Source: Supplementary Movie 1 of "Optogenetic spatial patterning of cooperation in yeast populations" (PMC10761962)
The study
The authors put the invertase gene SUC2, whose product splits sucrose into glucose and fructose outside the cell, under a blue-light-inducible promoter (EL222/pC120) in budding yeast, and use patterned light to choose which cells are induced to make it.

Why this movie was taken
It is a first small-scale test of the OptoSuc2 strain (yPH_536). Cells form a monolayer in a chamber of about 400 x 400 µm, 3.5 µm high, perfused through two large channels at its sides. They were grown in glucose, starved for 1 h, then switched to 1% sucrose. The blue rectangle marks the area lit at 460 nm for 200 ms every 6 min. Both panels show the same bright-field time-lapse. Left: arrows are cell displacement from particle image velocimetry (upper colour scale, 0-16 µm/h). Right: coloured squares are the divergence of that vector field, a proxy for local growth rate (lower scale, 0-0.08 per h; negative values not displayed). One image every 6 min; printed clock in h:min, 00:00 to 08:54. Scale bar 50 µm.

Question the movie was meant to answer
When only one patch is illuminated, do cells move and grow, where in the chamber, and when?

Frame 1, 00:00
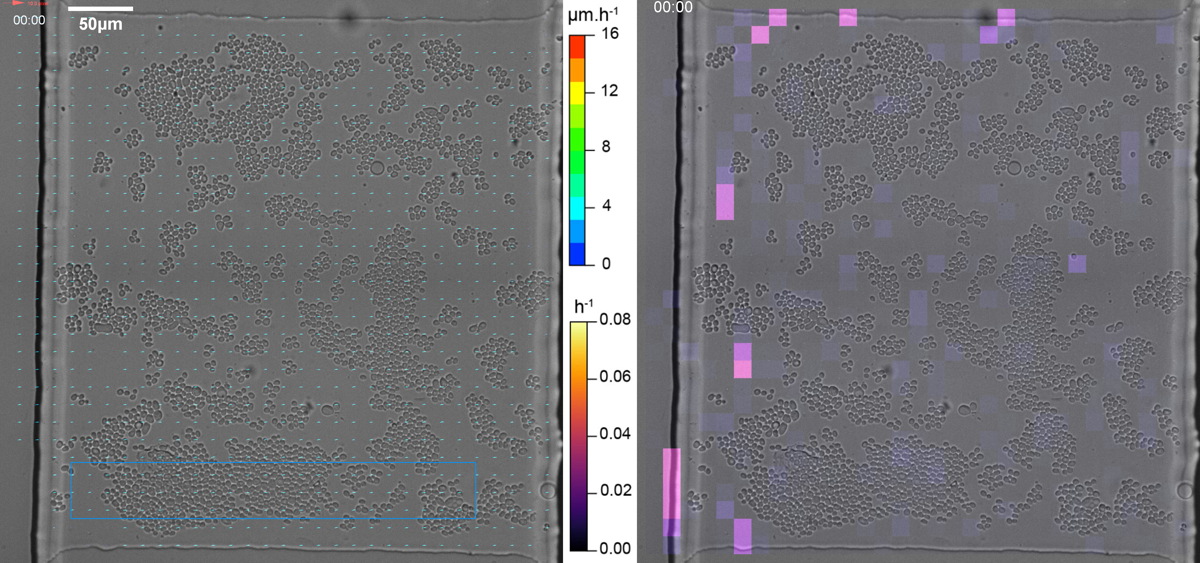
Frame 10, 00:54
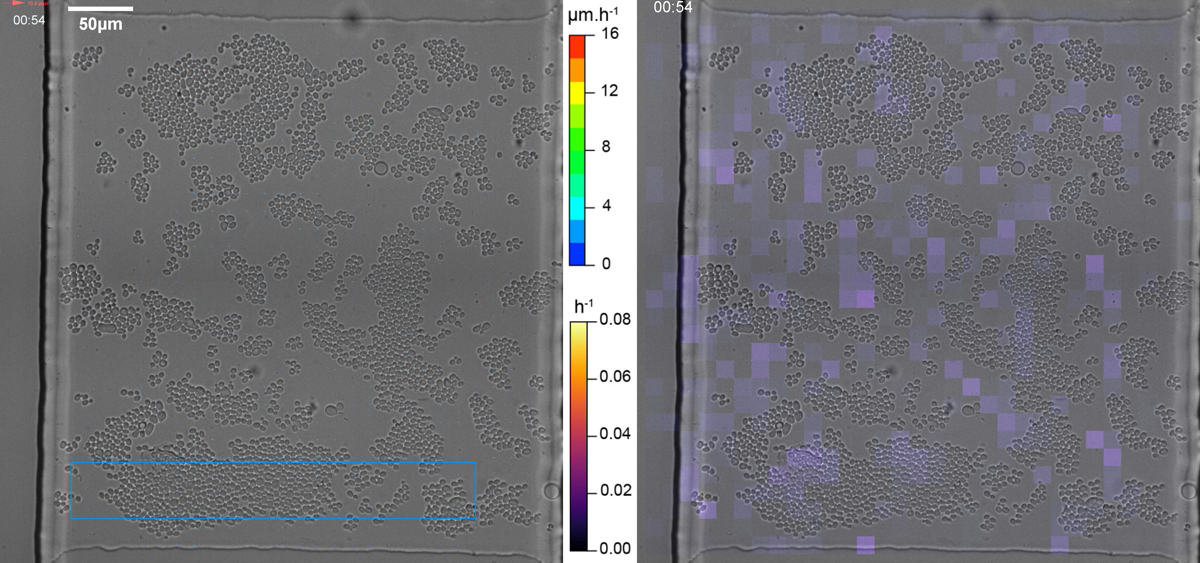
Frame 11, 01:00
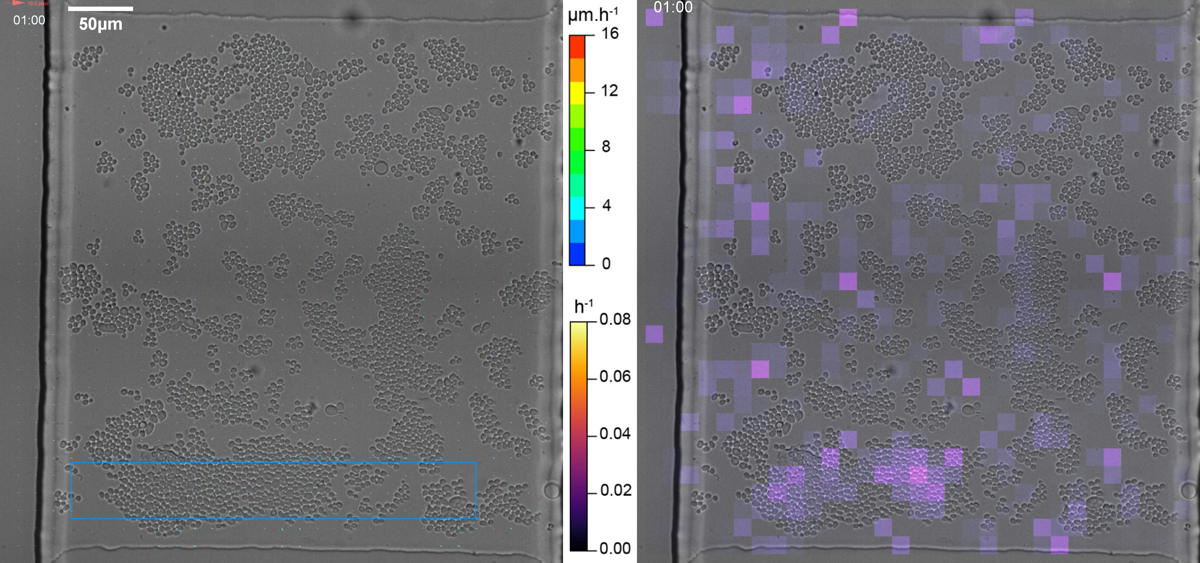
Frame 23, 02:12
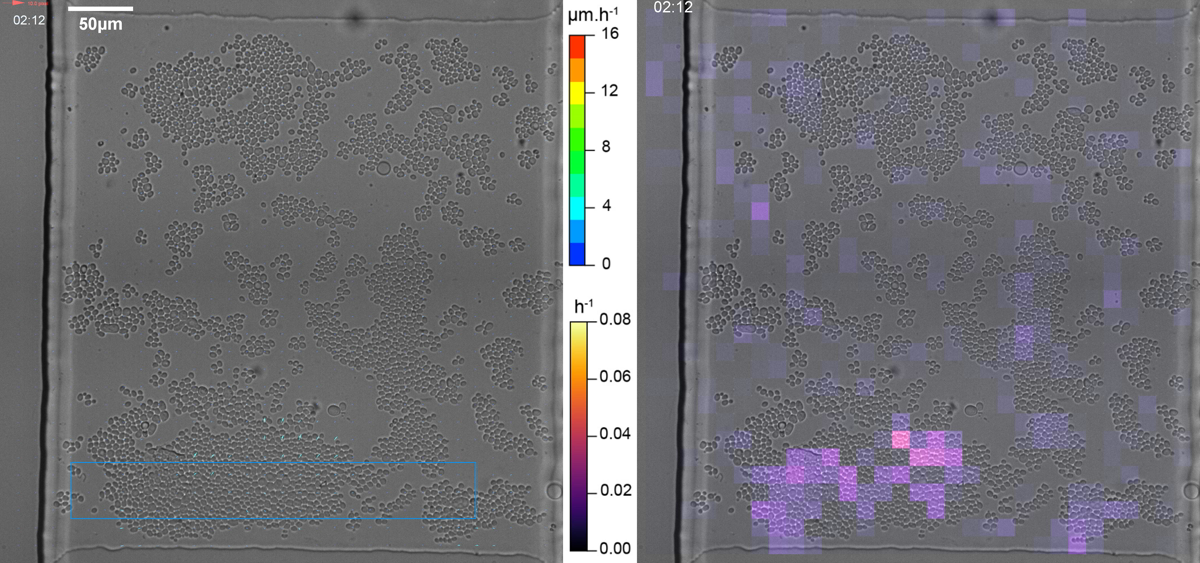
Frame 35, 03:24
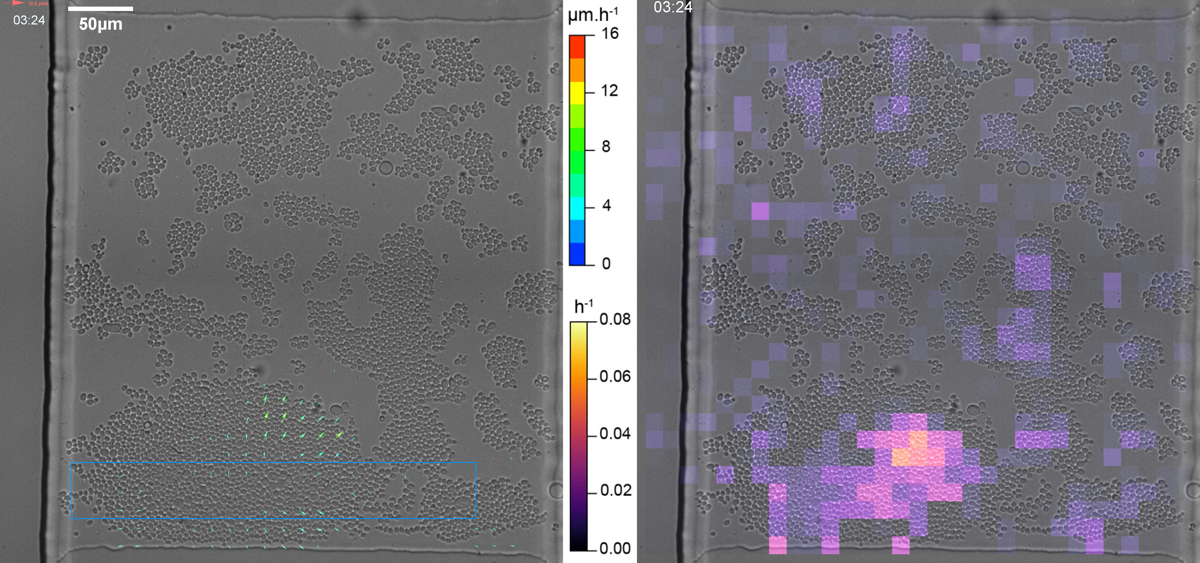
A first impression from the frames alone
Dark cells far from the light grow before contact, and their growth speeds up. In the frames the island fills its central hole and widens before the sheet reaches or pushes it. Its area rises about 0.04 per hour up to 03:24 and 0.08-0.09 per hour by 05:54. The background predicts little growth without light. A constant promoter leak would most simply give a steady rate. A rising rate suggests that invertase or hexose builds up, either from the island's own leak or from a growing number of distant producers. The sheet accelerates less over the same period, so this is not a simple common speed-up. The cause is inference.

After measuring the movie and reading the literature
Unlit yeast grow slowly, then speed up
In one chamber, a yeast island far from the light patch roughly tripled its growth rate over six hours before the lit sheet reached it; the paper already reports this late dark growth, and its cause (leaky enzyme production, sugar from lit cells, or both) was not tested.

The test that would settle the cause, segmenting a fully unlit chamber, cannot be run: no such movie is supplied, and the three other movies are plate scans. What follows is one chamber.

Far from the light, an island of yeast that should not make invertase grows, and its growth speeds up: 0.030 per hour in the first two hours, 0.065 in the next two, 0.087 in the third pair. Hour by hour it stayed near 0.04 for three hours, then stepped to 0.08-0.09. This survives four thresholds of four and complete hole filling. Optical flow in two dense lobes agrees; boxes that span holes or the lower lobe miss the middle rise. The island never joined the sheet by frame 60, so it was not pushed.

How general is it? All 14 of 14 clumps above 1,000 pixels grew faster late than early, but only four of them never joined the sheet; those four rose in every window. Among smaller clumps only 16 of 29 did, so the claim does not extend to them. Overall it is 30 of 43. Label noise and a real effect of clump size cannot be separated there.

The first reader's supporting argument fails. Dense lit cells go from about zero in the first hour to 0.22 per hour in the fourth, then level off, an earlier and larger acceleration than in the dark.

Nor does a rising rate exclude a constant promoter leak. Suc2p is long-lived, and the paper says that leak accumulates it; dark growth in mixed culture is near 0.11 per hour, above what the island reaches. Feeding from the strip is therefore allowed but not required. Distance does not decide: the correlation at 4-6 h is +0.18 for 43 clumps and -0.42 for 19 clean ones, neither significant. Recovery from starvation is also open.

The paper already reports late growth of distant dark cells and attributes it to diffusing hexose, because unlit chambers showed no significant growth. That control deserves caution. Its readout is PIV divergence, and in the lit movie four small clumps growing at about 0.12 per hour are coloured little more than empty medium. In the published control, cells look more numerous at 8 h than at 2 h, by eye only. The authors concede in the review file that dark cells may grow below PIV detection. Supplementary Fig. 4 tracks this experiment but is cropped to the lit end.

So this quantifies something already in the source paper; the cause is inference. What remains is an hourly rate for one island and a caution about the control.

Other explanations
1. Hexose from the growing lit sheet alone (the authors' reading), ~18%. For: the island's step (about 3 h) follows the lit rise (about 1 h); the control map shows no significant growth. Against: no robust distance trend in any window, and the control map is insensitive. Not excluded.
2. Recovery from 1 h starvation and medium switch, ~8%. For: the lit patch too is nearly still in hour 1 (0.007/h). Against: the island steps up 2 h later than the lit patch. Not excluded.
3. Spontaneous sucrose hydrolysis or other non-Suc2 growth as sole cause, ~3%. For: delta-SUC2 grows at about 30% of wild type. Against: under perfusion it should stay steady (inference).
4. Segmentation, focus or gap-filling artefact for the island, <3%: threshold range, filled holes and two dense-lobe flow boxes agree, though the lower-lobe and whole-island boxes miss the 2-4 h rise. For small clumps, label noise remains a real problem.
5. Push from the sheet: excluded for the island, never connected by frame 60. Not excluded for 10 of the 14 large clumps, which joined the sheet component.

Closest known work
Nearest: PMC10761962 (source, opened): same movie, late dark growth, leak and accumulation described. Left as new: only the hourly rate of the island and the count of clumps.
PMC3153487 (opened): invertase-producing clumps share hexose and grow where single cells cannot, with a proposed positive feedback; batch wells, no lit patch.
PMC6624017 (opened): perfused yeast monolayers form glucose gradients tied to local growth; glucose-fed, no invertase.
PMC10846273 (abstract opening only, not opened): cooperators keep 1% of the monosaccharides.

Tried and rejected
My earlier statement that acceleration is common to all dark clumps: narrowed after counting (30 of 43; small clumps 16 of 29). My earlier weak distance trend: dropped, its sign depends on which clumps are kept. Cell counting: noisy. Whole-island and lower-lobe flow: miss the 2-4 h rise. Right-island flow box: negative, straddles gaps. Sheet label area: corrupted by merging, replaced by flow in the lit patch. Regression on size and channel distance: no clear effect. The authors' overlay was sampled after a crashed first try: at frame 61, four mid clumps growing at about 0.12/h at 4-6 h had overlay colour 13.7 against 7.7 for empty medium and 36.4 for the island.

